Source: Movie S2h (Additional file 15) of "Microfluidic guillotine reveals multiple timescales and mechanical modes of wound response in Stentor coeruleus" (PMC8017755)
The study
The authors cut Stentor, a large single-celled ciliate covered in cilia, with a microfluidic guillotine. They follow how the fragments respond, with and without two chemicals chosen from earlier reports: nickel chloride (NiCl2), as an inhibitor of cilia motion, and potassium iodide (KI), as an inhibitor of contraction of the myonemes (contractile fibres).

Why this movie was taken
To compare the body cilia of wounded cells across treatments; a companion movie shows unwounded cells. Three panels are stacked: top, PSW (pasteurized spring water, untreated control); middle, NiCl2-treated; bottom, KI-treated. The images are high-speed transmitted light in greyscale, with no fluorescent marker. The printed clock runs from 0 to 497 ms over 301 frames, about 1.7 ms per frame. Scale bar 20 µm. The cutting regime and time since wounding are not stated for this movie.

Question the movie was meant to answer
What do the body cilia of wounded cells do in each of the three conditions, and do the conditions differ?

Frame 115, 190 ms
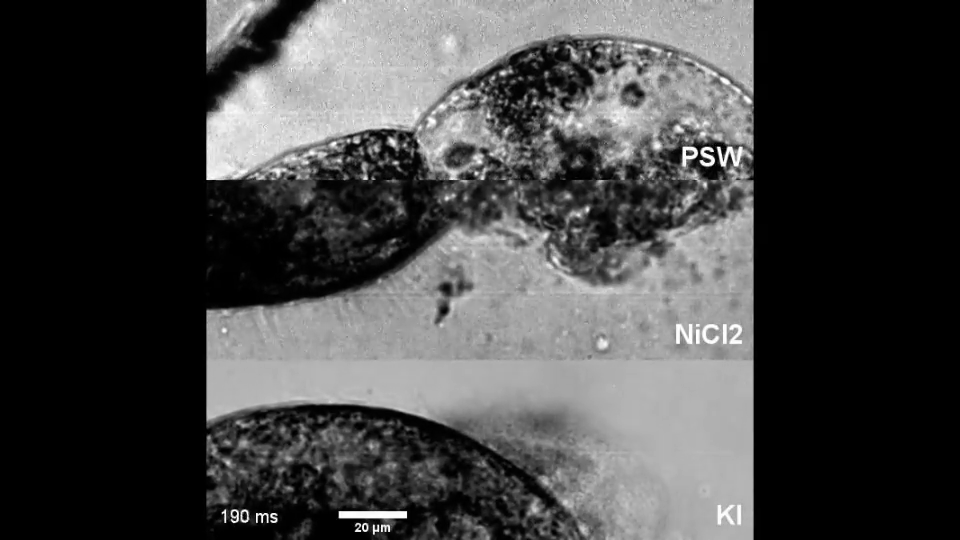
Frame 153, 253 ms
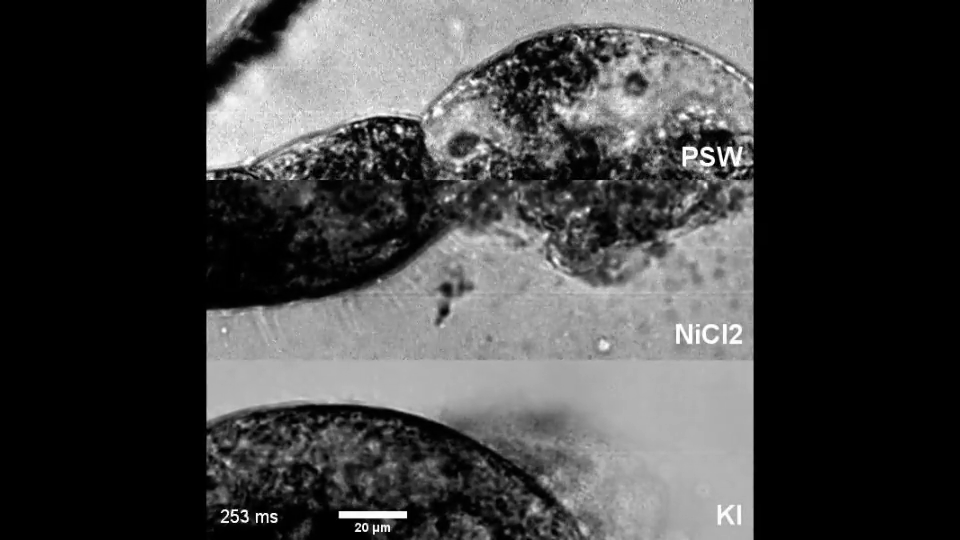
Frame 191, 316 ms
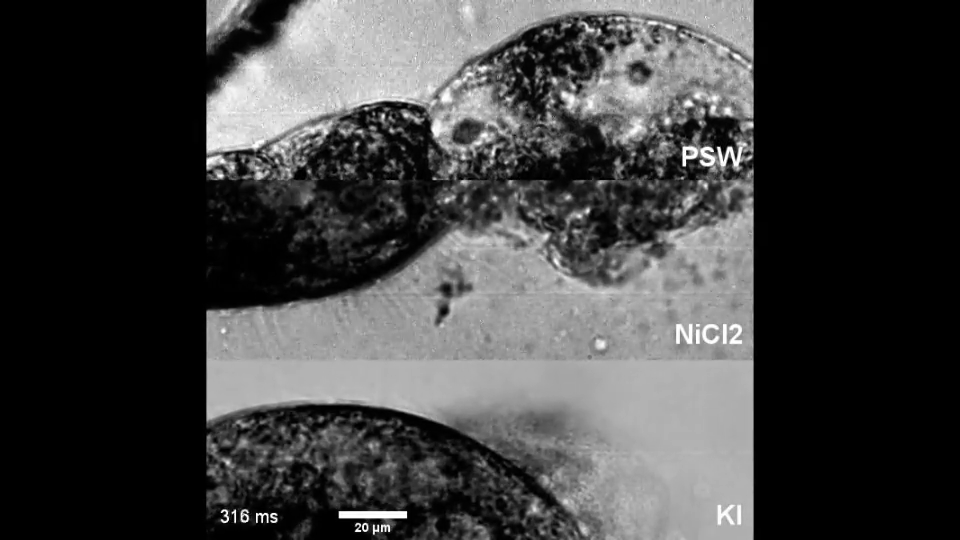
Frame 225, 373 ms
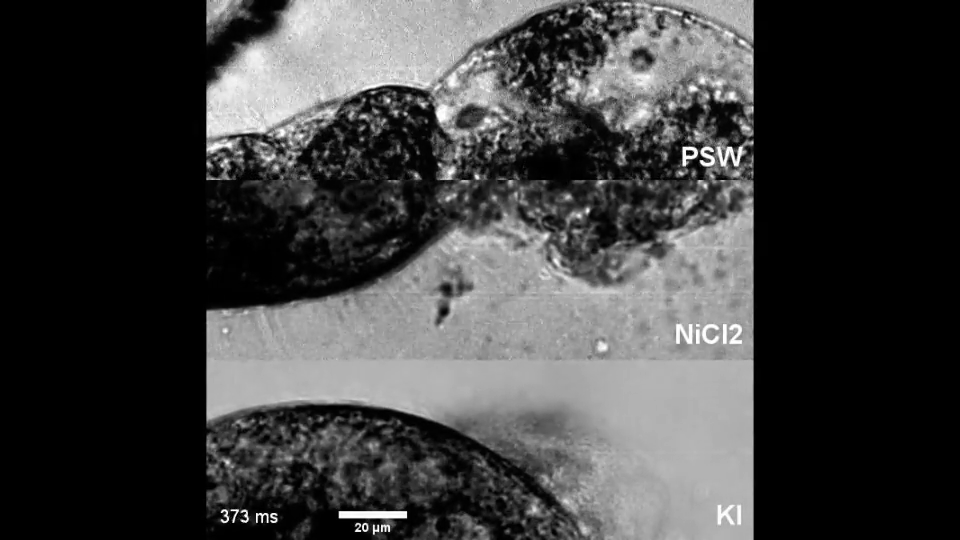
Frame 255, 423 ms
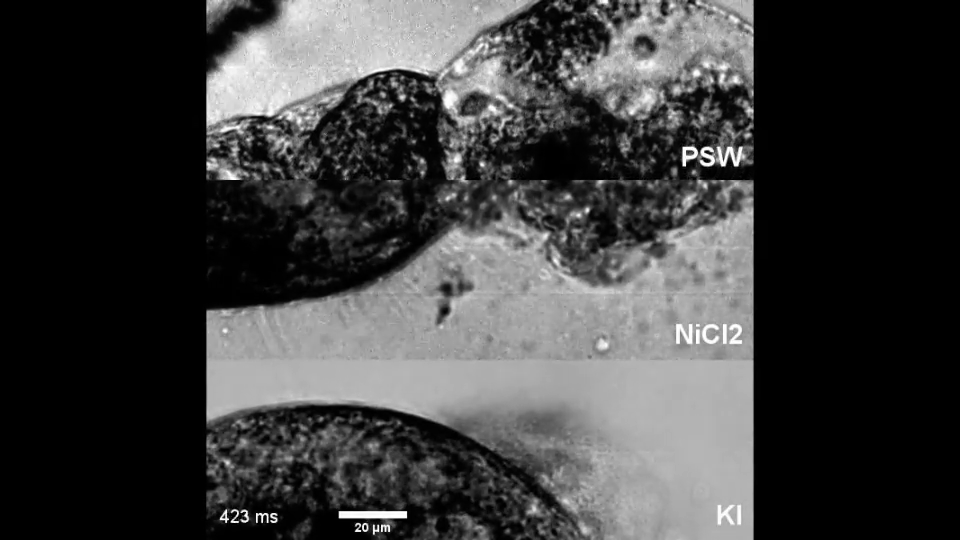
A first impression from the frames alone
The two lobes seem to roll differently, which could twist the cell at its notch. In the vacuolated lobe, the ringed granule and the dark oval inclusion beside the notch keep nearly the same separation as the cell advances, so this lobe mostly translates. Over the same frames the middle lobe's granules change pattern completely, and its dense cytoplasm gains and then loses a rounded edge. By eye, the notch also comes about 3-4 µm closer to the oval inclusion. If both lobes belong to one cell, rotation across a neck would twist it and could help pinch off or tear away damaged cytoplasm using ciliary force. The notes describe rolling but do not compare the lobes. The middle lobe is also rising from behind the panel edge, and the vacuolated lobe's dark granule patch shifts somewhat, so the difference may be smaller than it looks.

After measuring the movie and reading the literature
Two lobes: no differential roll or twist shown
In the one wounded cell filmed, the two lobes rise at slightly different speeds, but granules inside each move almost exactly with their own outline and show the same small depth pattern, so different rolling of the lobes and twisting of the neck are not shown.

The limits come first. This is one cell in one half-second cropped clip. My roll measure did not clearly register a known twist in another movie, so its only positive control is synthetic, and rolling through the focal plane cannot be tested here.

An untreated wounded Stentor shows a dense middle lobe and a paler vacuolated lobe meeting at a notch. The first reader thought that one translates while the other rolls, which could twist the neck.

Parts of the description hold. The notch gains about 3.4 µm on the oval inclusion between frames 118 and 290, and the oval and ringed granule keep their spacing. Middle-lobe texture loses correlation faster than the other lobe's dark patch at 7 of 9 start frames; the overall medians are 0.77 and 0.83 after 40 frames, with static panels at 0.98. This last result speaks for the first reader and I cannot fully explain it.

But the comparison rested on unequal landmarks. The dark patch of the vacuolated lobe moves right 9.5 µm while its granule moves 5.4, so that lobe does not simply translate. Much of the middle lobe's new pattern is material rising past the panel edge.

If one lobe rolled and the other did not, granules should slide under one outline only. In the middle lobe, 143 tracks differ from the outline by less than 0.1 µm per 20 frames except in the deepest bin, -0.13. In the vacuolated lobe, 125 tracks give the same pattern, +0.12 at the surface and -0.21 in the deepest bin. An imposed slide of 0.29 µm was recovered. If there is any tilt, it looks similar in both.

What differs is bulk rise: 20.5-23.4 µm for the middle outline against about 19 µm for the other, in a body drifting partly with nearby debris. Bending at the notch would fit, but the rotation difference is positive in only 6 of 8 windows, mean 0.55 degrees, standard error 0.34, so it is not established. Nor is it certain that the lobes are one cell. No cause, ciliary or otherwise, was tested.

The twisting idea is the paper's own: ciliated parts rotate until the wound site pinches, over 20-100 s, less often in nickel (Figs 3c, 4d,e, 5d). Figs 1 and 2 add no motion. This clip adds no evidence for it, and interest is low.

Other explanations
1. Differential roll about the long axis that twists the neck (about 8%). For: lower texture correlation in the middle lobe at 7 of 9 start frames. Against: granule-minus-outline slides are near zero and alike in both lobes, -0.13 and -0.21 µm at the deepest bins, slightly larger in the vacuolated lobe if anything, which meets the first reader's own refuter of similar rotation in both. Not excluded: roll seen at mid-plane, where material crosses focus without moving sideways. 2. A similar small tilt or focus drift in both lobes, read differently because one lobe has fine dense texture and the other large landmarks (about 40% as a contributor; compatible with the best explanation). For: matching depth pattern; equal decorrelation at 2 of 9 start frames. Against: the oval and clear areas stay better correlated. 3. Two touching cells or fragments (about 12%). For: a dark line runs from the notch to the panel edge in frames 200-301, and fragments touch in additional file 5. Against: shared drift. The crop hides the junction, so untested. 4. Compression or display artefact (under 5%): static panels hold 0.98; the blocky last frame is outside the span.

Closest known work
Nearest, opened: PMC8017755 (source). Same: ciliated part rotates, twists and pinches a neck, with a nickel comparison. Differs: whole-cell views over tens of seconds, while this 0.5 s clip shows no differential roll. What is left as new is only the small unexplained difference in lobe rise and texture change in one cell. PMC8511388 (Stentor regeneration review, opened by search words): covers wound healing; my words returned no twisting passage. PMC11018760 and PMC7017328: openings in search results only, not opened; no neck twisting mentioned in what was shown. The rotokinesis paper cited by the source did not appear in my search and was not opened.

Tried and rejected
Hinge-like in-plane bending was my first reading; on eight windows it is 6 of 8 with mean 0.55 deg, se 0.34, so it is now only a possibility. A normal-distance outline test failed in later windows when the outline left the frame or jumped into pale cytoplasm. The vacuolated-lobe bins of a check were unreliable for the same reason and were replaced by restricted columns with outline jumps excluded. Single-patch correlations suggested little difference; larger sets showed a modest one. The roll measure on the twisting movie gave no clean separation.

